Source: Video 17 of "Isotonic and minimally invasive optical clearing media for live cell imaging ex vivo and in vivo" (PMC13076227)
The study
The authors develop SeeDB-Live, an isotonic medium containing bovine serum albumin and meant to reduce light scattering in living tissue, and test it in cultured cells, organoids, brain slices and the mouse brain.

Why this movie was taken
It is part of the test of one-photon epifluorescence voltage imaging in vivo. Mitral/tufted cells in the olfactory bulb of an anesthetized 4-month-old Pcdh21-Cre mouse express the voltage indicator Voltron2 (methods: Voltron2-ST) from a Cre-dependent AAV, labelled with JF549 dye. The matching experiment was filmed about 90 µm deep, in the glomerular layer, after 1 h in SeeDB-Live; the caption does not state depth or clearing. Single panel. Only regions picked by software (ilastik) from the baseline image are coloured; the rest is black. Colour shows −ΔF/F0, bar −0.4 to 1.0 (unit not printed, probably percent). Voltron2 dims on depolarization, so brighter colours mean more depolarized. The clock runs 0 to 4.998 s; about half the frames are repeats. No scale bar. Whether odor was given is not stated.

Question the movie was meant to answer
When and where does the voltage signal change across the labelled processes, and how does its timing compare between regions?

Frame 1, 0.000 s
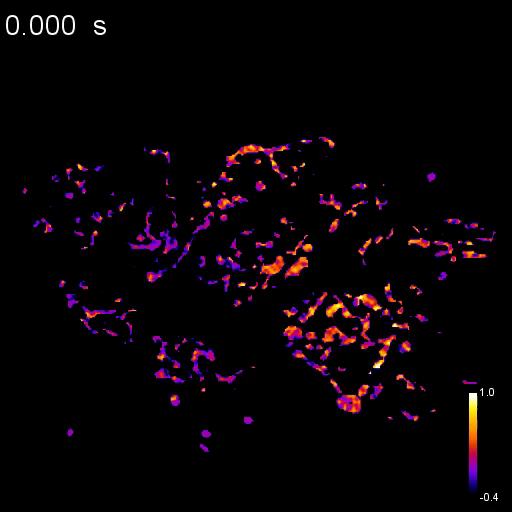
Mitral and tufted cells, the output neurons of the olfactory bulb, are shown here mainly as pieces of their processes. Each cell typically sends one apical dendrite into a single glomerulus, where its tuft receives glutamate from sensory axons expressing the same odorant receptor. Sister cells sharing a glomerulus are coupled by gap junctions and shared transmitter, while local interneurons inhibit them. Nasal airflow can also drive sensory input, so their voltage often follows breathing even without odor. Voltron2 reports these slow potentials, letting the movie test whether processes depolarize together within a glomerulus and at different times between glomeruli.

At clock zero, membrane potential already appears uneven. The dense cluster at lower right, probably one glomerulus's tufts, has many segments well above baseline, as do two thick processes near the centre. A rounded profile at that cluster's lower border, possibly a tufted-cell soma, is moderately raised. The left and lower-left groups mostly lie near baseline, with scattered higher patches. This may catch glomeruli at different phases of a rhythm, but one frame cannot separate that from steady differences, noise, or blood-flow and motion effects on ΔF/F0.

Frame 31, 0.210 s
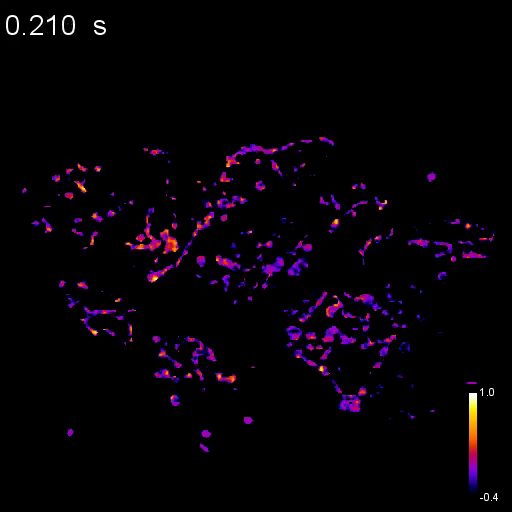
The lower-right tufts lose their depolarization within about 70 ms, so the high voltage at clock zero was transient, not a fixed difference between processes. Repolarization is staggered: the putative soma and the cluster's left side fall by 0.028 s, while its right edge and the two thick central processes stay raised, then drop by 0.070 s. This weakens my reading of the cluster as one synchronous glomerulus; it may mix cells or compartments with different inputs. Such a rapid, patchy fall is hard to explain by slow blood-flow change, though motion is not excluded. Ending excitatory input and inhibition from local interneurons could both contribute.

The soma and parts of the cluster rise again more weakly near 0.112 s, when the lower-left group briefly depolarizes. By 0.210 s the cluster is low again, while the left group and its neighbouring oblique process are raised. Regions therefore peak at different times, but this interval is too short to show a breathing rhythm.

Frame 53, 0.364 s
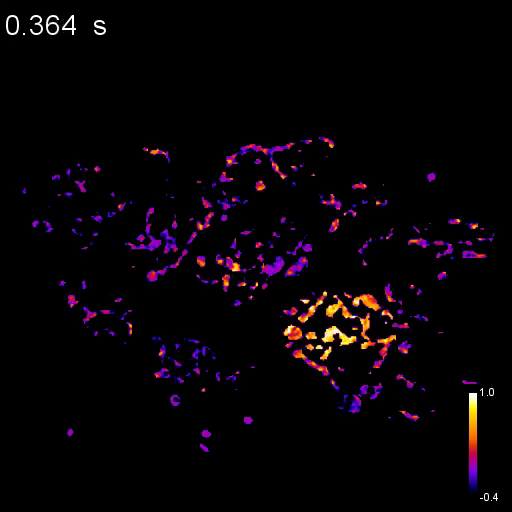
The core tufts of the lower-right cluster now depolarize together. They lie near or slightly below baseline through 0.350 s, then nearly all reach high values within a single 14 ms step. This revives the single-glomerulus reading I had weakened: the core behaves as one unit, while the right edge and the putative soma follow another course. Shared sensory input probably triggers it, with glutamate spillover, gap junctions and external tufted cell bursts amplifying it, as in the near all-or-none glomerular depolarizations known from slices.

The putative soma rises from 0.224 s and stays raised through 0.308 s, joined by the short processes beside it, but is back near baseline by 0.322 s, about 40 ms before the core fires. The lower-left group, raised between 0.238 and 0.308 s, also drops below baseline before that moment. Inhibition triggered by the core's firing therefore cannot have started either fall; waning input, a separate rhythm or background correction of scattered light could. The oblique process between core and soma is depolarized only along its upper part, next to the tufts, so the soma may belong to another glomerulus.

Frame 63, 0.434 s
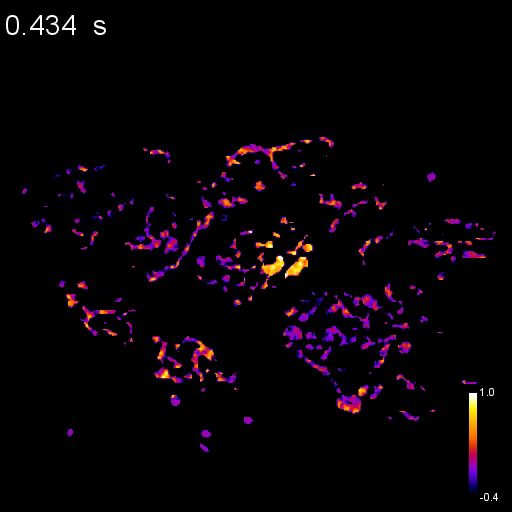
The lower-right core repolarizes as fast as it fired: most of its tufts fall steeply between 0.364 and 0.378 s, hold modestly above baseline, then settle near it by 0.434 s. This corrects my slice comparison, since those glomerular depolarizations usually last hundreds of milliseconds. A synchronized spike or short burst, curtailed by repolarizing currents and perhaps inhibition, fits better; if labelling is sparse, one cell's spike spreading through its tuft could also look like this.

The lower-left group stays low at 0.378 s, rises by 0.392 s and remains raised, a slower course suggesting sustained synaptic drive. Its lag could reflect release from inhibition or an independent rhythm.

At 0.434 s the two thick central processes and smaller neighbours depolarize together within 14 ms, while segments to their left stay near baseline. They probably share a cell or a coupled group. Because the lower-left group stays raised during this event, an artefact of subtracting a common background becomes less likely.

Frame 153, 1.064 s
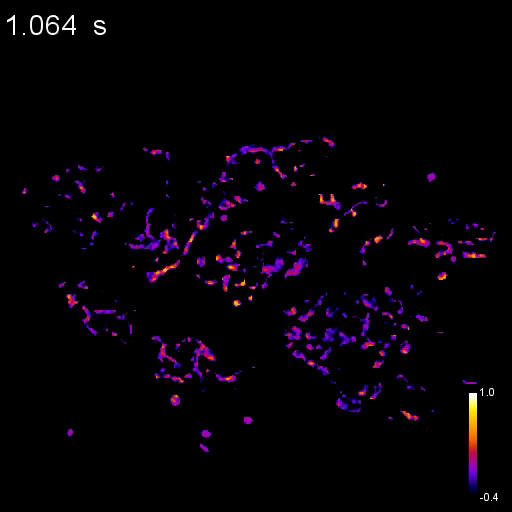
The lower-right core fires again as a unit, first at 0.826 s, more strongly at 0.854 s, and is near baseline by 0.882 s. This comes 0.49 s after the 0.364 s event, close to breathing intervals measured in anesthetized mice (about 0.41 s; PMC7378796), but two peaks do not establish a rhythm.

The thick central processes follow, as they did at 0.434 s. They fire at 0.938, 0.966 and 0.994 s and return to near baseline between, which fits three spikes or very brief bursts 28 ms apart. Their first peak trails the core's by 84 ms, against 70 ms in the previous cycle. The core joins the last two at lower amplitude, and the cluster's right edge, the upper-right and the far-right processes rise at 0.966 s. Most groups lie near or below baseline by 1.064 s.

The putative soma is low at the core's peak, but high at 0.770 and 0.924 s, supporting a separate cell or inhibition timed to core firing. The lower-left group is near baseline before and during the 0.854 s peak, with no dip, weakening interglomerular inhibition.

At 0.644 s the thick processes' left neighbours depolarize strongly while the thick pair stays modest, so this cluster probably intermingles different cells.

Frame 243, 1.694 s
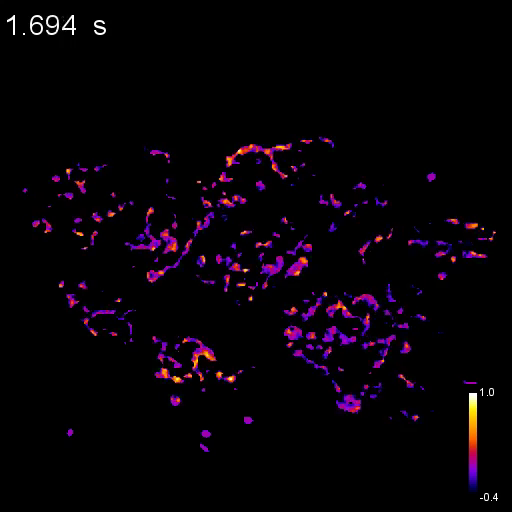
The lower-right core fires again at 1.330-1.344 s, and the thick central processes follow at 1.400 and 1.428 s. The core's main peaks at 0.364, 0.854 and 1.344 s are each 0.49 s apart, and the thick group's first peak has trailed them by 70, 84 and 56 ms. Such spacing makes a breathing-locked drive near 2 Hz likely, with the two groups answering at different phases, although breathing itself is not recorded and one group exciting the other remains possible.

The rounded profile on the core's left edge and the lower end of the upper oblique process are already raised at 1.274-1.288 s while most core tufts are near baseline, so parts of the cluster receive earlier drive.

The lower-left group fires at 1.106 and 1.288 s and is near or slightly above baseline at the core's peak, so it does not regularly oppose the core.

Upper-right and far-right processes peak together at 1.596 s and fall within 14 ms, probably sharing input. The putative soma, the lower oblique process and the far upper-left processes follow at 1.610-1.624 s, which supports the lower oblique process as part of the soma's cell. Nearly all regions are at or below baseline at 1.638 s.

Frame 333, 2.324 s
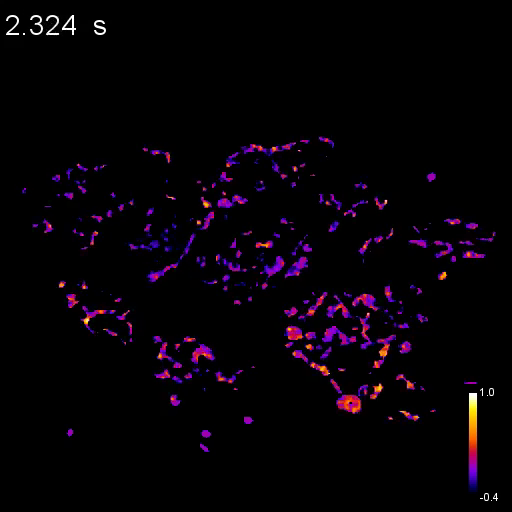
The cycle of about 0.49 s continues. The lower-right core fires at 1.792 s, more strongly at 1.834 s and again at 1.890 s, falling to near baseline between the last two. The thick central processes then fire at 1.904 and 1.932 s, reaching about 0.6 on the scale, and are quiet by 1.946 s. In four successive cycles their first firing has trailed the core's largest peak by 56-84 ms, so both groups probably follow one shared drive at different phases; excitation from core to centre is less likely but not excluded.

The core also holds more than one unit. The rounded left-edge profile, the left-edge tufts and the upper oblique process join strongly at 1.834 s, then fire nearly alone at 2.268 s while the other tufts stay modest. They are probably another cell sharing the glomerulus.

The putative soma, the lower oblique process and nearby right-hand processes peak together at 1.722-1.736 s and again at 2.170-2.184 s, times when the core is near baseline or only weakly raised. The soma is low at 1.834 s, so it follows its own course. The far upper-left processes and a branched group beside them peak at 2.086 s.

The core's weak response near 2.268 s shows that the rhythm biases firing without dictating it.

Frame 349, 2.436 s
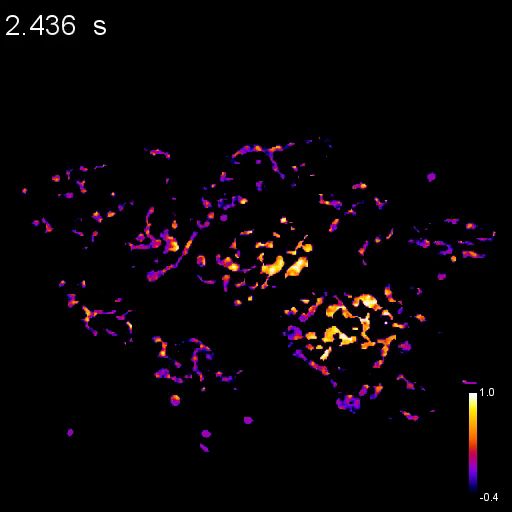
The thick central processes fire on schedule and the lower-right core now fires with them. The central processes lie below baseline at 2.380 s, rise slightly by 2.408 s and are high at 2.422 and 2.436 s, about 0.5 s after their previous firing. The core is partly raised at 2.422 s and peaks at 2.436 s, about 0.60 s after its last strong firing. This time it trails the centre by one 14 ms step, whereas in four earlier cycles it led by 56-84 ms. Core firing is therefore not needed to trigger the central group; a shared rhythmic drive with variable timing in the core fits better.

The rounded left-edge profile and upper oblique process stay near baseline, as a separate unit within the cluster would.

The putative soma, raised at 2.380 s, is already falling at 2.408 s and low at the core's peak. The lower-left group, raised at 2.352 s, also declines beforehand. Inhibition triggered by core firing therefore cannot have started either fall; waning or differently timed input is likelier. The far-right and upper-right processes peak briefly together at 2.394 s, again as a pair.

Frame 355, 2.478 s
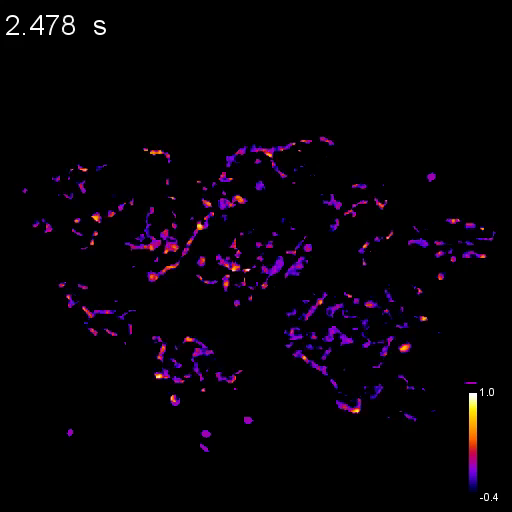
The core and the thick central processes now repolarize after their joint firing, with most of the drop within 14 ms. Both are only slightly above baseline at 2.450 s and lie below it by 2.478 s, without one side of the core outlasting the other. This repeats the 0.364 s pattern and fits a spike or brief burst; repolarizing currents, waning drive or inhibition could end it.

At 2.464 s the left neighbours of the thick processes depolarize strongly, several near the top of the scale, then mostly decline by 2.478 s. This supports intermingled cells or coupled groups firing separately, as at 0.644 s, perhaps within one glomerulus.

The lower-left group stays at or slightly below baseline throughout. It rose about 28 ms after the core's 0.364 s firing but does not do so here, so that lag is not a fixed consequence of core firing and rebound from inhibition becomes less likely. The putative soma lies below baseline. By 2.478 s nearly every labelled group is near or below zero, which suggests a common lull in input between cycles, although background correction could contribute.

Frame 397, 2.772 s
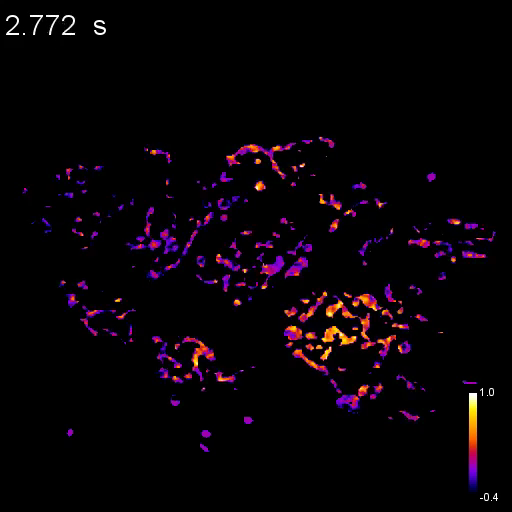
The lower-right core fires again as a unit: its tufts lie near or below baseline at 2.744-2.758 s and nearly all are strongly depolarized by 2.772 s. The rounded left-edge profile and oblique process rise earlier, at 2.702-2.716 s, but subside before the core fires, so theirs is a separate event rather than a graded start. This firing comes 0.34 s after the late one at 2.436 s, but 0.94 s after the strong peak at 1.834 s, close to two cycles of the earlier rhythm.

The putative soma fires strongly at 2.562 s with the lower oblique process and the nearest short process, within about 28 ms, and is below baseline 14 ms later. The core tufts stay near baseline meanwhile. In this study's slice recording of Voltron2, a mitral cell's spikes raise tuft and soma together, so a soma active without these tufts probably belongs to another cell. Blur of soma light may exaggerate its link to the closest processes.

Other groups peak separately: the core's right edge at 2.520 s, far upper-left processes at 2.576 s, forked left-flank processes at 2.632 s, the lower-left group at 2.646 s and the thick processes' left neighbours at 2.702 s. This suggests partly independent inputs, perhaps to different glomeruli. The hooked lower-left process is moderately raised at the core's peak, so these groups do not simply oppose each other.

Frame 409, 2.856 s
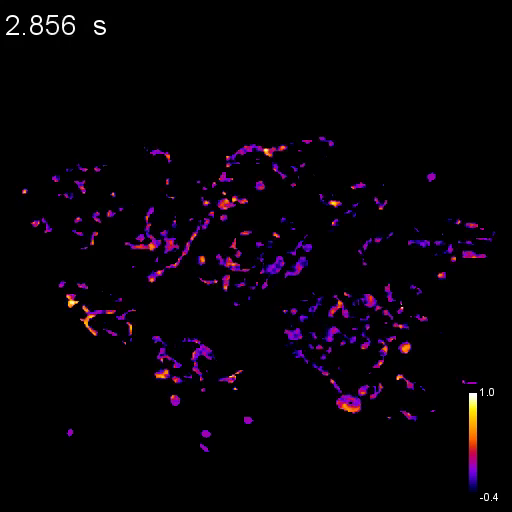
The lower-right core fires twice in quick succession: its tufts stay strongly depolarized through 2.786 s, fall to near baseline at 2.800-2.814 s, fire again more strongly at 2.828 s, drop by 2.842 s and lie mostly below baseline by 2.856 s. The peaks are about 42 ms apart and most core tufts reach near baseline between them, which fits two spikes or brief bursts more than firing on one high plateau. The left-edge profile stays modestly raised at 2.800 s and joins both. Similar pairs came at 0.826 and 0.854 s and at 1.792 and 1.834 s, so one cycle of drive can evoke repeated firing.

The thick central processes stay low throughout. In four of five earlier cycles they followed the core by 56-84 ms, so only 28 ms after the core's last peak it is too soon to say whether they will follow.

The putative soma is near baseline at both peaks and rises only slightly by 2.856 s, favouring a separate cell. The hooked lower-left process rises with both firings, suggesting shared input, though scattered light may contribute. The forked left-flank processes depolarize only at 2.856 s, consistent with separate input.

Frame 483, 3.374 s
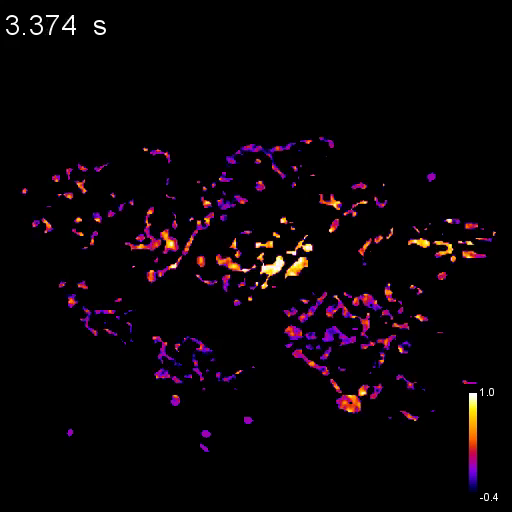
The core-then-centre sequence runs twice here. The thick central processes fire at 2.898 and again, less strongly, at 2.940 s, starting 70 ms after the core's last peak. The core then fires as a unit at 3.248-3.262 s, and the thick processes reach the top of the scale at 3.374 s, 112 ms later, when most core tufts are back near baseline. The central group's firing has now recurred at intervals of 0.46-0.52 s in seven cycles. A rhythmic drive reaching two glomeruli at different phases fits best, and the spacing lies in the range of breathing under anesthesia (2-4 Hz; PMC7378796). Direct excitation by the core would need a delay varying from 56 to 112 ms and would not explain 2.422 s. The left neighbours also rise at 3.374 s, so they can fire with the thick pair.

The upper-right and far-right processes peak together at 2.926, 3.290 and 3.374 s and are near baseline between, suggesting brief shared firing.

The lower-left group is raised at 3.024 s, peaks at 3.122 s and is back at baseline by 3.192 s. The core's right edge, the putative soma and the left neighbours also peak at 3.122 s. The soma is below baseline as the core fires, but high with the lower oblique process at 3.374 s, supporting that pairing.

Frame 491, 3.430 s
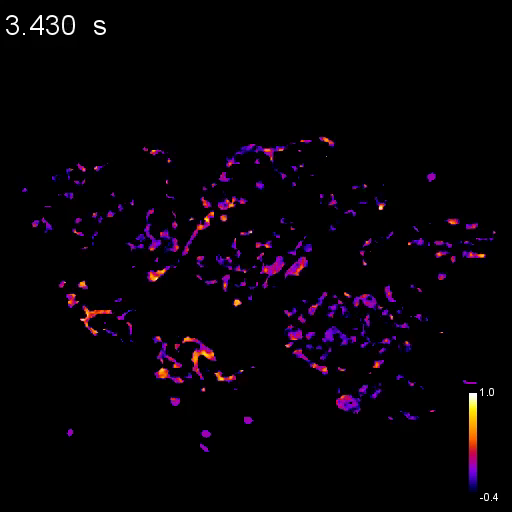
The central cluster repolarizes unevenly: its two thick processes lose most of their depolarization within 14 ms, rise again modestly by 3.416 s and settle near baseline by 3.430 s, while their left neighbours stay raised through 3.402 s. This fits a spike or brief burst on slower synaptic drive, with cells sharing that drive ending their firing separately.

The upper-right and far-right processes mostly collapse to or below baseline in the same 14 ms, as brief after this peak as after their earlier ones. Spikes probably contributed, and repolarizing currents, input withdrawal or inhibition could end them.

The lower-left group climbs as the others fall. Its hooked process rises clearly by 3.402 s, joined by a forked process to its left by 3.416 s, and both remain raised. The core last fired strongly about 140 ms earlier, so rebound from it is an unlikely cause; later-phase input fits better. The putative soma, raised until 3.402 s, then declines independently.

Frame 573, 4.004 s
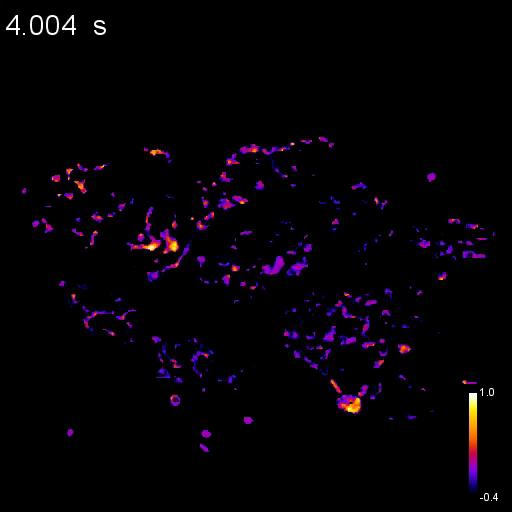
The central thick processes keep the beat, firing at 3.808 and again at 3.906 s, each for about one 14 ms step with a return to near baseline between, so separate spikes or bursts fit better than one long depolarization. The first comes 0.43 s after 3.374 s. The core beforehand is only modestly raised, at 3.710 s, so strong core firing is not required. The left neighbours fire out of step with the thick pair, at 3.850 and 3.892 s, which supports two populations in this cluster. The upper arched process fires at 3.640 and 3.682 s.

At 3.920 s the rounded left-edge profile, left-edge tufts and upper oblique process fire almost alone while the other core tufts stay modest. This repeats 2.268 s and supports a second cell in that glomerulus. One step later, at 3.934 s, the lower-left group jumps from near baseline to its strongest depolarization so far and is quiet again by 3.948 s. My description of this group as slower and sustained was too narrow.

The putative soma, below baseline through 3.948 s, is moderately raised by 4.004 s with the lower oblique process, while the upper oblique process and core are below baseline. The two parts of that process probably belong to different cells. Voltage is low across most other regions at 4.004 s, perhaps a shared lull, although background correction may contribute.

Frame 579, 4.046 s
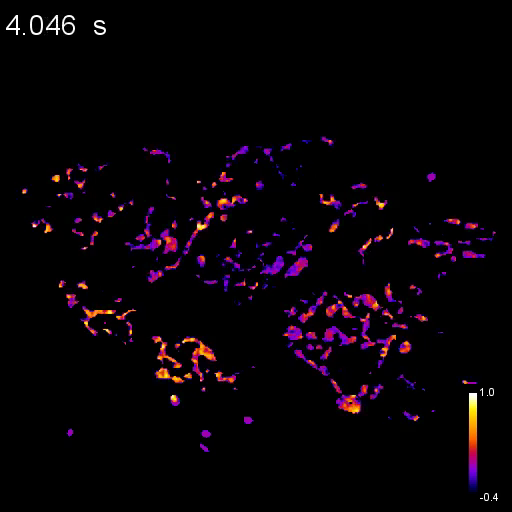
The lower-left group fires again nearly as a unit, about 110 ms after its stronger firing at 3.934 s. Its processes lie mostly below baseline at 4.004 s, rise patchily at 4.018 s and more evenly by 4.032 s, then almost all, including the hooked process, become depolarized within the last 14 ms. That ramp and jump suggest synaptic drive building until spikes or a burst add to it. No strong unit-wide core firing comes just before, which argues against rebound from core-driven inhibition.

The core also climbs, but only slightly above baseline. Branched processes beside the lower-left group and several upper-right processes rise too, as if a widespread lull in input were ending. The central thick processes stay mostly low and the upper arched process falls, so a uniform artefact is unlikely.

The branched left-flank processes that were raised at 4.004 s lose most of their depolarization within 14 ms, consistent with a brief spike or burst. The putative soma stays depolarized through 4.032 s, outlasting them, then eases.

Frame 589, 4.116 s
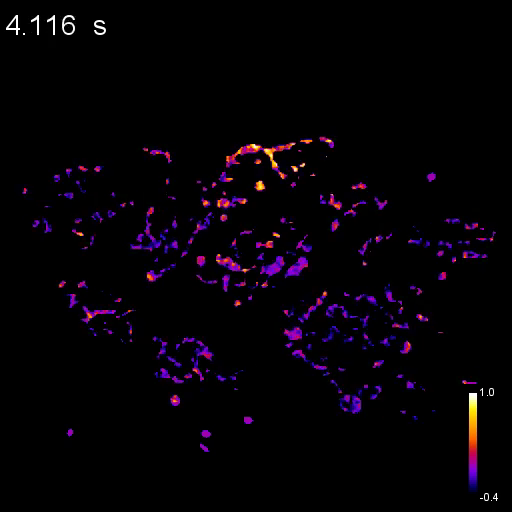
The upper arched process now depolarizes as the lower groups fall silent. It climbs from near or below baseline at 4.046 s to high values by 4.102 s, along with a small rounded profile beneath it. By 4.116 s its left limb is easing while its descending branch peaks. Voltage usually spreads along a dendrite faster than this, so separately timed inputs or overlapping processes of different cells are likelier than one travelling signal.

The lower-left group loses nearly all its depolarization within 14 ms, fitting spikes or a short burst, and is only near baseline again at 4.102 s. The lower-right cluster is higher at 4.060 s, with its right edge strongest, then declines; the putative soma outlasts the core until 4.102 s. Here the lower-left group leads, so its earlier lag behind the core was not a fixed order, further weakening the rebound idea.

One short process above the soma and processes to its right peak at 4.088 s as the soma eases. They often change together but only partly follow the soma, so they probably belong to another cell.

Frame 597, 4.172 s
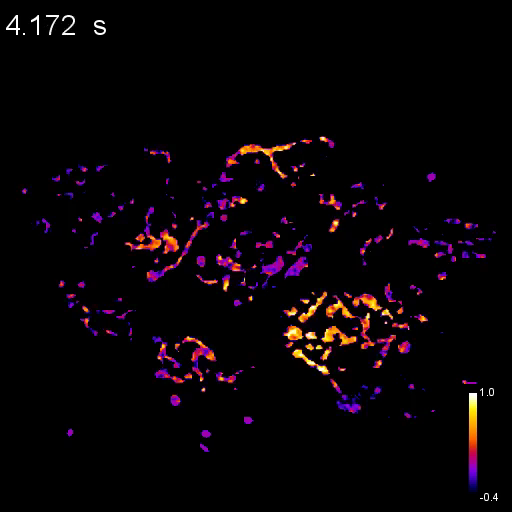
The lower-right core fires again as a unit, strongest along its left side. Its tufts are mostly low at 4.144 s, with only the rounded left-edge profile slightly raised, then nearly all depolarize strongly by 4.172 s. The upper oblique process is strongly depolarized with that left edge, whereas the lower oblique process is only slightly raised and the putative soma is below baseline. The upper part shares the left-edge cell's firing at 2.268 and 3.920 s, and the lower part shares the soma's, so overlapping cells now fit better than one dendrite whose signal fades toward its soma.

The lower-left group is moderately raised at 4.144 s and no higher as the core fires, so it leads again. The left-flank branched processes join the core while the thick central processes stay low, which suggests partly shared, selectively timed input.

The upper arched process dips at 4.144-4.158 s, then its arch and descending branch recover together. This favours one dendritic tree over my overlapping-cells reading, whereas the rounded profile beneath fades without recovering and is probably separate.

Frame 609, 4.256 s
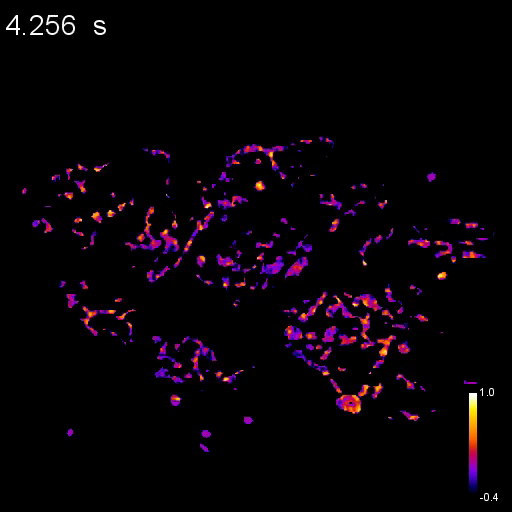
The lower-right core fires repeatedly about 30-40 ms apart, at 4.172, 4.200 and 4.242 s, with a different recruitment each time. Its tufts drop sharply by 4.186 s, recover by 4.200 s, stay moderately raised, peak again at 4.242 s and collapse by 4.256 s. Continuing synaptic drive probably carries several spikes or bursts until repolarizing currents, waning input or inhibition ends them. The rounded left-edge profile and upper oblique process are near baseline at 4.200 s while neighbouring tufts are already high, and strengthen by 4.228 s. They probably belong to one cell, distinct from others sharing the glomerulus.

The putative soma is highest at 4.256 s, when that upper oblique process has fallen, whereas the lower oblique process and a short process just above the soma are modestly raised with it. The soma thus stays tied to its nearest processes and not to the core's tufts. Its ring-shaped signal supports a cell body with membrane-bound Voltron2.

The left-flank processes peak at 4.186 s and fall below baseline within 14 ms, so they follow the core's first peak rather than simply join it. The lower-left group peaks near 4.200 s, then goes quiet during the core's last firing.

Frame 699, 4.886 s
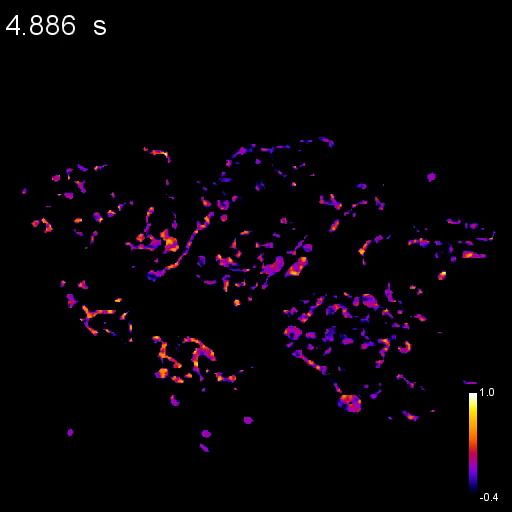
The core-then-centre cycle returns twice. The thick central processes fire at 4.340 s, about 100 ms after the core's last peak. The core builds from 4.676 s, fires at 4.718 s and again, as a unit, at 4.746 s, and the thick processes climb from 4.760 s to a peak at 4.802 s, 56 ms later. Their firings are 0.53 and 0.46 s apart from their neighbours in the series, still close to the 0.48 s mean. At 4.774 s the branched left-flank processes fire between these peaks, near the top of the scale, so a third group has its own place in this cycle.

The central cluster splits cleanly into two populations. The thick pair's left neighbours fire at 4.326 and 4.368 s, with the long flanking process, on either side of the thick pair's firing, and are low at 4.802 s. Two cells or coupled groups with separate drive fit best, whether in one glomerulus or two adjoining ones.

The upper arched process depolarizes at 4.676 s and is below baseline by 4.886 s. The putative soma is raised at 4.466 s with the adjoining oblique process while the core is near baseline, again favouring their connection. The lower-left group rises at 4.466 s and the left-flank forked processes at 4.564 s, but both are raised at 4.886 s, so their relative timing varies.

